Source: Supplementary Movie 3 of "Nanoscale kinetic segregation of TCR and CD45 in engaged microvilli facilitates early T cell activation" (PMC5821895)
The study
The authors use live-cell two-colour single-molecule localization microscopy to study how the T cell receptor (TCR) and the bulky membrane phosphatase CD45 are organised at the surface of T cells landing on antibody-coated glass.

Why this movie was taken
It is a zoomed view of a newly forming contact region of a live Jurkat E6.1 T cell (human line) on a coverslip coated with anti-CD3, which stimulates the TCR. A companion movie uses anti-CD45, the non-stimulating condition. Green dots are TCRζ-Dronpa molecules (PALM); red dots are CD45 labelled with antibodies carrying Alexa647 (dSTORM). Each dot is a localized molecule, not a cell or vesicle. Imaging is in TIRF, so only membrane close to the glass is seen. Dronpa bleaches fast, so green positions were filtered to persist for a set time; red was not. The methods say each image accumulates about 2–2.5 s of acquisition, but the movie legend says 10 s, so the frame interval is unsure. No clock is printed. Scale bar 0.5 µm.

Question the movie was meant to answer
How are TCR and CD45 molecules positioned relative to each other in the contact region, and does this change over time?

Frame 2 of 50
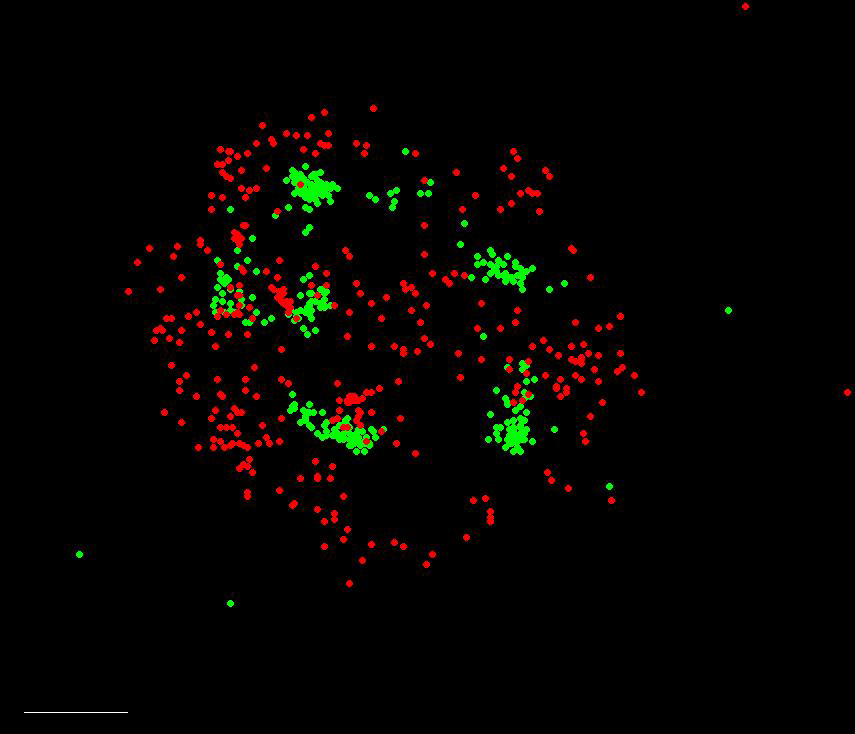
The surface of a Jurkat T cell is settling onto anti-CD3, which binds the TCR complex and stimulates it as antigen would. TCRζ carries the ITAM tyrosines that the kinase Lck phosphorylates. CD45 both activates Lck, by removing its inhibitory phosphate, and strips phosphates from ITAMs, so its distance from the receptor matters. In the kinetic segregation model, close contacts squeeze out CD45's tall ectodomain, letting phosphorylation win. This movie tests whether the two proteins separate and how that arrangement evolves.

The TCRs are already concentrated in roughly half a dozen patches, each a few hundred nanometres across, within a contact about 2.5 µm wide. They were probably captured where membrane first met antibody, but receptors gathered beforehand on microvilli would look the same, and CD45 is reported to be largely absent from microvillus tips even before contact (PMC8222282). The patches were outlined a frame earlier, when only a few CD45 molecules were detected among them; a whole-cell view of the same contact shows mostly CD45 at that moment, so which protein arrived first is unresolved. CD45 is now spread more loosely between and outside the patches, reaching farther toward the contact's edge. Separation is uneven: the densest upper TCR patch holds almost no CD45, while a looser patch on the left is intermixed with it, and small CD45 concentrations abut other patches. Partial segregation is therefore present, but its cause is not shown. Dot density is not a reliable protein count, because repeated blinking can mimic clusters and only TCR positions were made to persist.

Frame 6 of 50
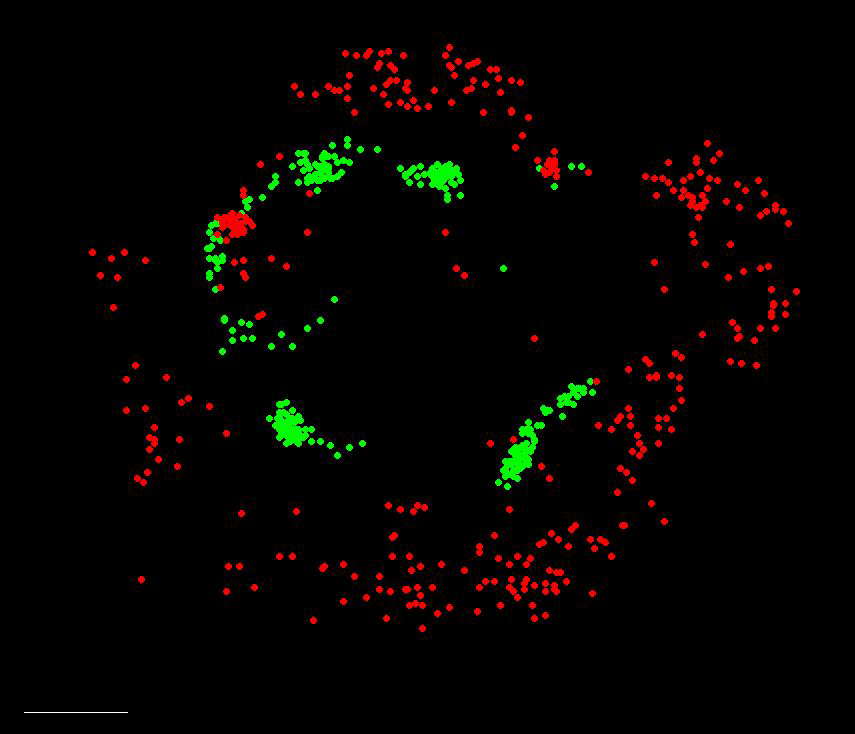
CD45 has left the middle of the contact and now forms a broken outer ring, while the main TCR patches remain inside it, so CD45 redistribution now accounts for most of the separation. The central clearing came early and abruptly. A strand of CD45 reappeared there briefly, so the zone is not sealed. The ring then kept widening, from about 2.5 to 3.4 µm across, as the cell probably spread.

Anti-CD3 probably anchors the TCRs, though the persistence filter exaggerates their stability. Even so, they reorganise: a second dense patch grew beside the upper one, the lower right patch stretched outward, and the upper right patch nearly vanished, through dispersal or bleaching. A compact CD45 cluster still touches the left TCR arc.

Size exclusion from close contact fits this, but the centre is largely empty of TCR too. Membrane lifting out of the TIRF field, or CD45 carried outward with spreading membrane, could contribute.

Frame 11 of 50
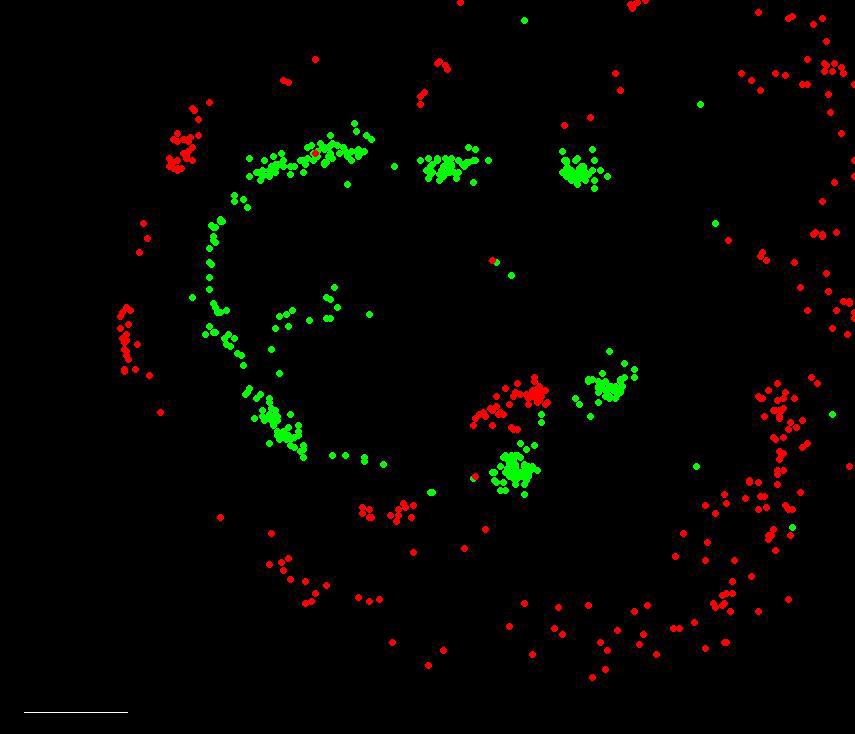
The contact is spreading unevenly while its early TCR patches stay nearly in place, so the two proteins are moving apart mainly because CD45 recedes. On the right, CD45 almost touched the stretched TCR patch; it now lies roughly 0.7 µm beyond it and partly outside the field, while the left border has barely moved. A wider view of the same cell shows where that right side is heading: its CD45 rim is meeting the rim of a neighbouring contact just beyond the field. A few isolated TCRs appear in the newly covered zone.

The TCRs, probably held by anti-CD3, have joined into a thin arc along the left, and the lower right patch has split in two. The original upper right patch has not recovered. Instead a new, dense TCR patch has assembled about 0.6 µm farther out, where a CD45 cluster with a few TCRs stood at frame 6, while the old site kept only a handful of receptors for a few frames. TCR capture has therefore moved outward with the contact. The CD45 cluster touching the left arc loosened and is gone, leaving that arc mostly free of CD45.

Exclusion remains leaky: CD45 gathered briefly under the upper middle patch, then cleared, and a new group now abuts the lower right patches. Membrane dipping back toward the glass could explain these visits. The wide empty gaps suggest size exclusion at TCR patches alone does not set CD45's position; actin-driven spreading may contribute.

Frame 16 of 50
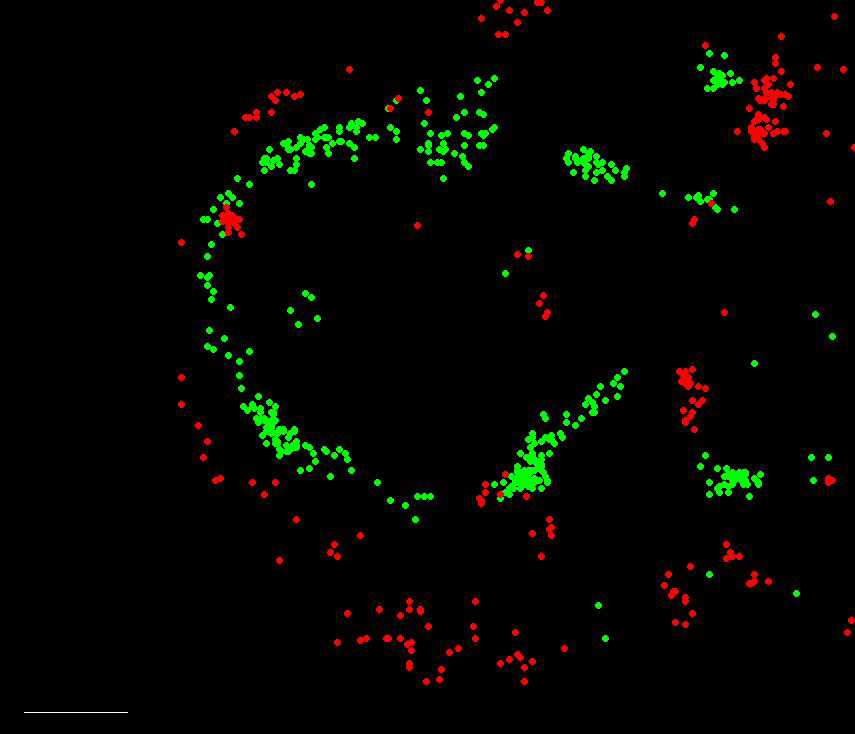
The contact is making new TCR patches on its right side, so TCRs are no longer limited to the early patches. A wider view of the same cell shows that this side is no longer a free edge: it has joined a neighbouring contact, and the new patches are forming in membrane between the two. At lower right, scattered TCRs appeared beside CD45, gathered loosely with a few CD45 molecules among them, then condensed within about a frame into a CD45-free patch roughly 0.3 µm across. At upper right, a few TCRs within a CD45 group became a compact patch beside it. This order, mixing then separation, suggests that anti-CD3 captures TCRs as close contact forms and CD45 is squeezed aside locally. The persistence filter helps TCRs accumulate, but would not by itself compact them.

The older patches hold their places. The two lower right patches quickly rejoined as one strand once the CD45 beside them dispersed, so that split was brief. CD45's right-hand recession has given way to separate clusters, one about 0.3 µm from the strand, as expected where two rims merge. On the left, CD45 outside the arc has thinned to fewer than half the molecules seen at frame 12, and a compact group touches the arc again, so exclusion remains leaky.

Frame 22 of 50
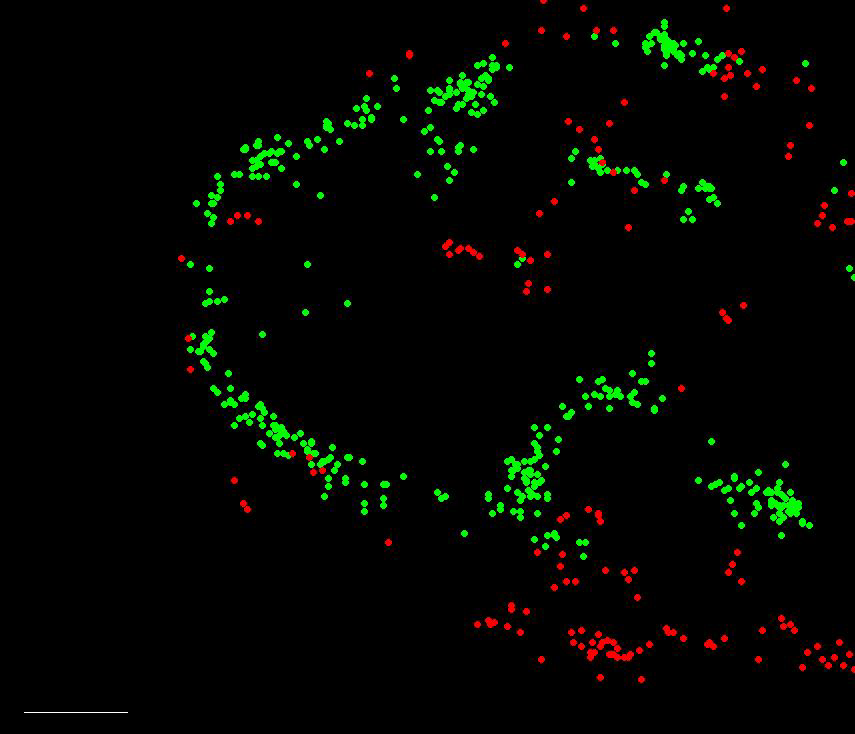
CD45 is losing its outer position on the left: its margin has drawn in by about 0.3 µm since frame 12, and only a few molecules remain outside the TCR arc. The membrane edge may have lifted or retracted there, so segregation is weakening on that side. The early TCR patches meanwhile are remodelling into a curved band. The dense lower left patch has stretched along the arc, and the loose upper middle patch has condensed about 0.2 µm outward. The upper right patch relocated toward the edge by a similar distance, mostly within one frame. Cytoskeletal pulling, exchange of molecules or shifting of the close membrane could each produce this.

The new lower right patch was less settled than I described: it loosened at once, then re-formed within a frame and grew outward. This suggests that capture starts reversibly and then stabilises. The patch right of the upper middle one stretched into a strand as CD45 came to lie among its TCRs, but it kept its number of receptors, so this looks like rearrangement rather than loss.

CD45 entered the interior in several places and crossed the left arc, then mostly withdrew. Its lower outer border briefly sharpened into a line, later shifting rightward. Exclusion looks like a dynamic bias, not a seal.

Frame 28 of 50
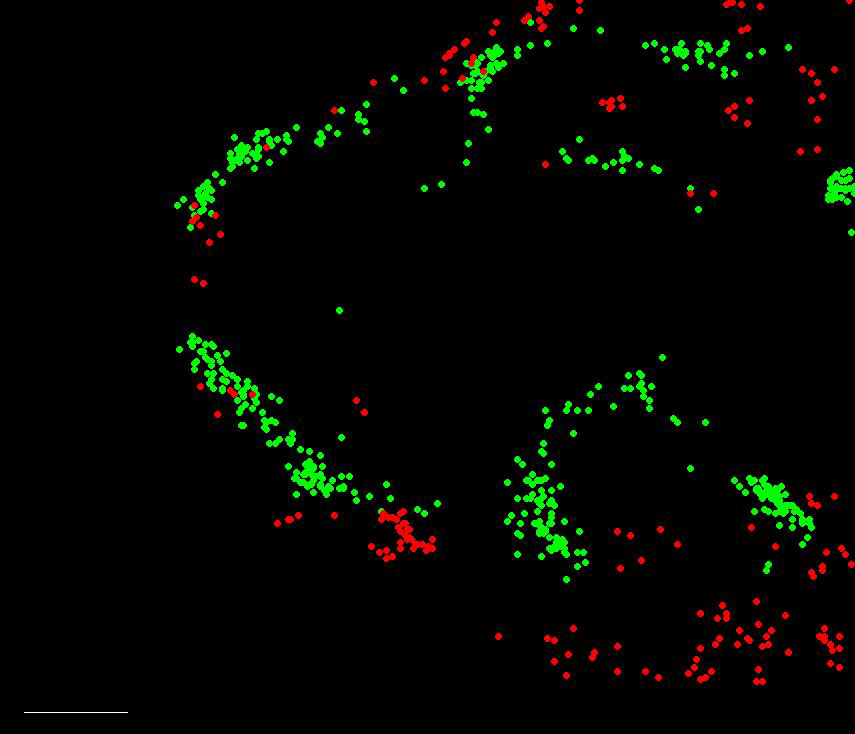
CD45 now lies against the TCR band instead of in a separate rim. On the left, nearly all of it sits on the arc or touching it, and over these frames about a quarter of all CD45 in the field lies within 0.1 µm of a TCR, against roughly 4–11% between frames 3 and 12. The outer membrane that carried the rim has probably lifted or retracted, which brings the phosphatase back beside the receptors without dispersing them.

The contact has also repeated its mixing-then-separation sequence at the right edge of the field. A few TCRs there intermingled with CD45, then compacted over a frame or two into a patch now free of CD45, though the field cuts it off. This supports local capture by anti-CD3 with CD45 displaced as close contact forms.

The newer lower right patch now looks mature. CD45 briefly flooded its surroundings, yet only a few molecules appeared among its TCRs, and the patch stayed compact as most of that CD45 dispersed a frame later. CD45 therefore remains mobile or repeatedly re-enters the TIRF field, while the patch resists it. CD45 also settled along the outer side of the upper middle patch, and at the lower end of the left arc it condensed against TCRs already there.

The inner strand on the upper right lost about half its TCRs for one frame after CD45 had left, then partly recovered, so its turnover does not follow CD45 entry.

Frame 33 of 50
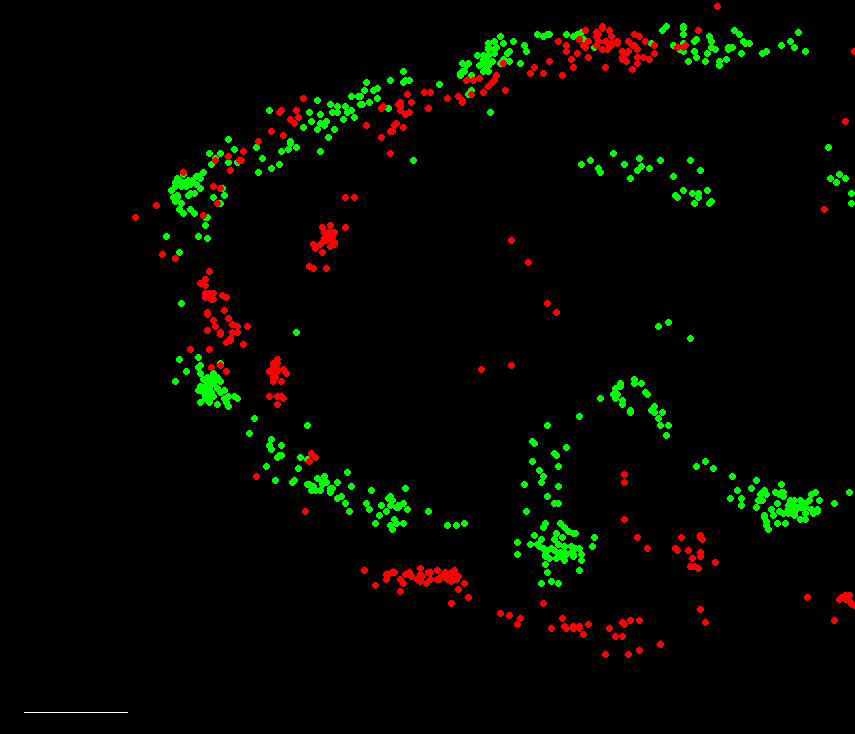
CD45 has entered the interior of the contact while its outer rim on the left is almost absent, so the inside-outside order has failed on that side. It came first as scattered molecules, then as compact clusters just inside the left arc and in its TCR-poor gap. Along the upper band it switched from mainly the outer to mainly the inner side. CD45 therefore avoids dense TCR patches more than the contact centre itself; membrane dipping toward the glass, or CD45 diffusing through, could bring it in.

The lower end of the left arc shows one local challenge and repair. CD45 condensed tightly against the TCRs that already marked this tip, and they thinned slightly. More TCRs then gathered there, the CD45 cleared within a frame, and it now lies about 0.3 µm outside as a narrow band. Anti-CD3 recapture with local CD45 exclusion fits this, and the receptors evidently held the site through the encounter.

The older lower right TCR strand condensed at its outer end. The right-edge patch thinned to a few TCRs in this field, but a wider view shows receptors just across the field edge, so part of this change is the patch straddling the border.

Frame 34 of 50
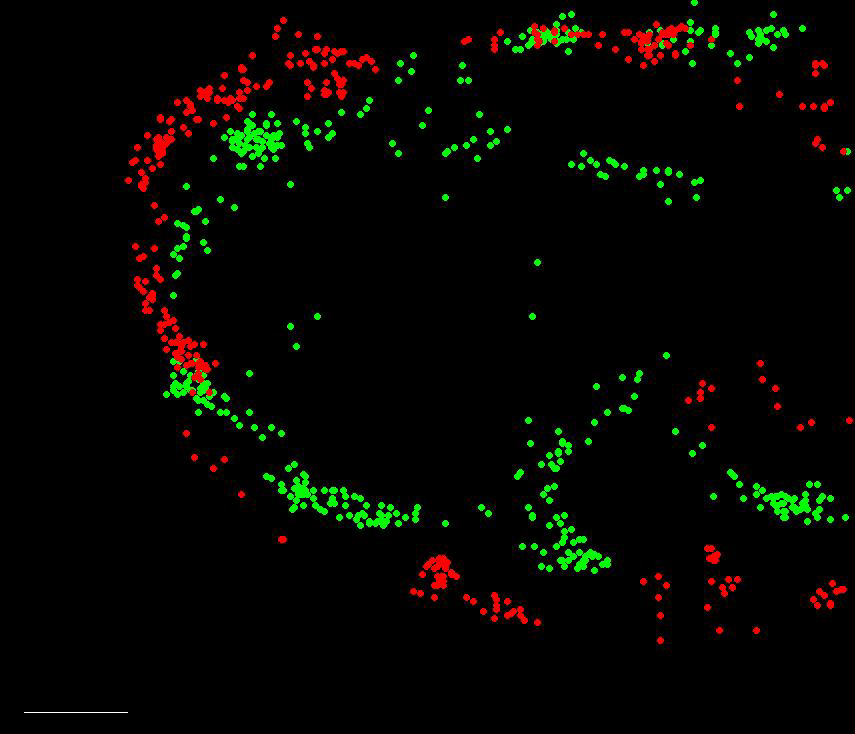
CD45 has returned to the outer side of the left contact within a single frame, restoring a strong inside-outside separation there. The clusters inside the left arc are gone, and CD45 now forms a nearly continuous rim from the lower left TCR patch to the upper border, its margin about 0.2 µm farther out than a frame ago. More CD45 appeared in this rim than disappeared from the interior and the arc, so the rim was not built only by pushing CD45 outward; membrane probably spread or came back to the glass beyond the arc, carrying CD45 with it. Fast diffusion could add to this. The short-lived interior clusters may have been a few molecules blinking repeatedly.

The TCRs reorganised too. The dense patch at the bend of the arc and the one above it thinned, while a compact, CD45-free patch appeared between them, about 0.4 µm from each. Inward pulling, merging, or release and new capture could explain this. A few TCRs now line the gap that CD45 vacated.

Exclusion is still local: CD45 overlaps the top of the lower left patch. Along the upper edge, a TCR patch dispersed while TCRs gathered among CD45 farther right. This resembles earlier mixing, but separation has not followed yet.

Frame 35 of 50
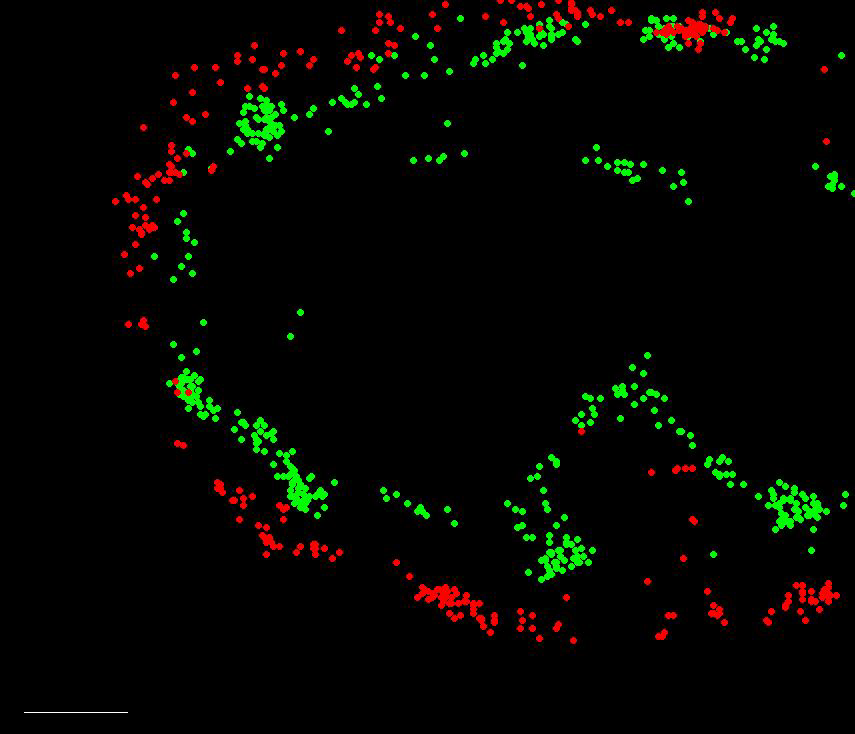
The two proteins have separated further along the left side, though not over the whole contact: about a quarter of all CD45 still lies within 0.1 µm of a TCR, as in the previous frame. At the left TCR patch, most of the overlapping CD45 left within one frame while the TCRs stayed compact. This favours selective CD45 loss, since membrane lifting should have dimmed both, although the persistence filter could hide a brief TCR loss. The upper left rim of CD45 loosened and shifted outward, but the TCR patch that appeared last frame persists beside it.

The TCRs are also linking up. The lower left patches now join through a new bridge, with CD45 outside it, while the former inner tail thinned. On the lower right, TCRs form an arch between the older strand and the mature patch as CD45 disappears from the interior above it. New antibody capture or cytoskeletal alignment could build such bridges.

Along the upper edge, separation has now partly followed mixing: CD45 moved to the outer side of one TCR patch. Just to its right, however, a dense CD45 cluster sits among TCRs, so clustering alone does not ensure exclusion.

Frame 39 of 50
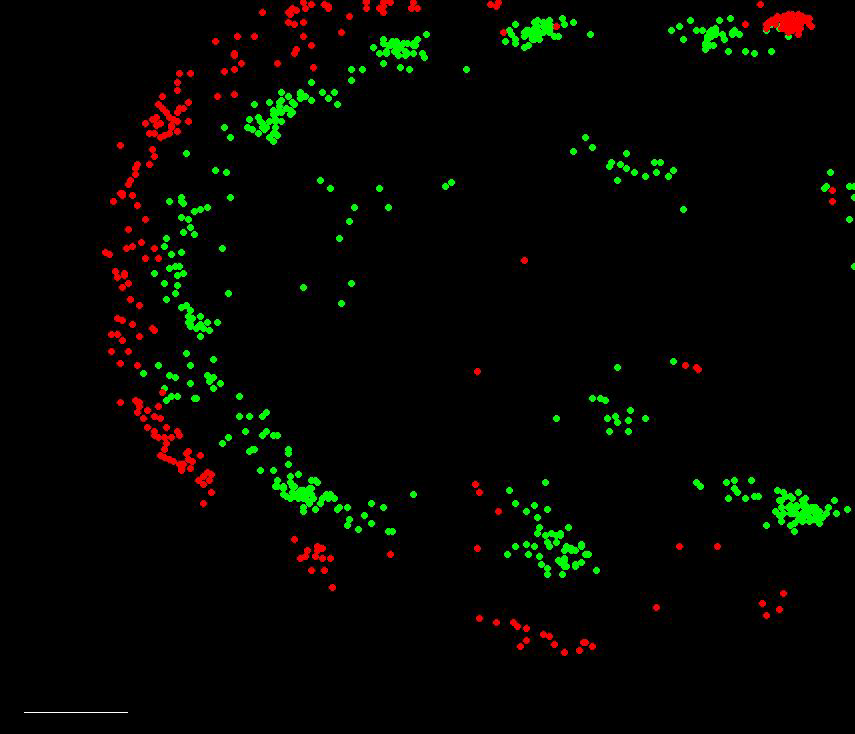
The contact has sorted TCR and CD45 into a nearly continuous double band on the left, with TCRs inside and a CD45 rim about 0.3 µm farther out. TCRs first lined the gap above the lower left arc, broke apart briefly, then rejoined. The CD45 rim lengthened sharply only in the last frame, so its continuity may not last.

The upper-edge CD45 cluster that overlapped TCRs has gradually slid rightward as a compact unit, and now sits about 0.35 µm from the TCR patch's centre. Exclusion there was delayed rather than absent. It occupies ground where another TCR patch disappeared, so CD45 also moves into places that TCRs vacate.

At the left TCR patch, CD45 re-entered, then the TCRs dispersed as others compacted just above. Loosening of the close contact could explain both, though CD45 need not be the cause.

The lower right arch was short-lived: its links dissolved within two frames while the patches at its ends remained. Antibody capture probably holds patches better than bridges.

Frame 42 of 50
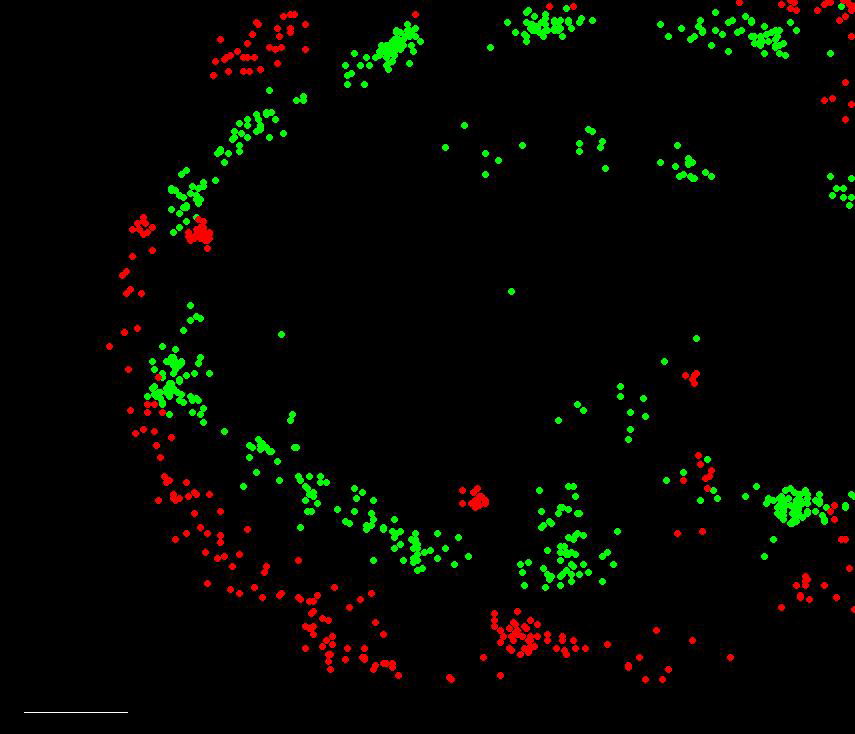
The contact keeps its order, TCR inside and CD45 outside, while the molecules forming it turn over. The left TCR patch re-formed within a frame at the site where it had dispersed, so its loss was brief. Anti-CD3 probably recaptured TCRs there, though CD45 still touches its lower edge.

The lower left TCR patch split, then drew out along the arc as a thinner strand. CD45 outside it first condensed against the TCRs, then spread about 0.4 µm farther out, probably as the membrane advanced or made new contact there. The left double band is now broken at its middle: the TCRs there came and went, and the upper left CD45 rim thinned, but plenty of CD45 still lies about 0.3 µm outside the arc as a whole. A compact CD45 cluster now abuts the inner side of the TCRs at the break.

On the upper right, CD45 slid outward and dispersed as TCRs extended into the vacated ground, so replacement works both ways. The mature lower right patch again stayed compact after brief CD45 contact.

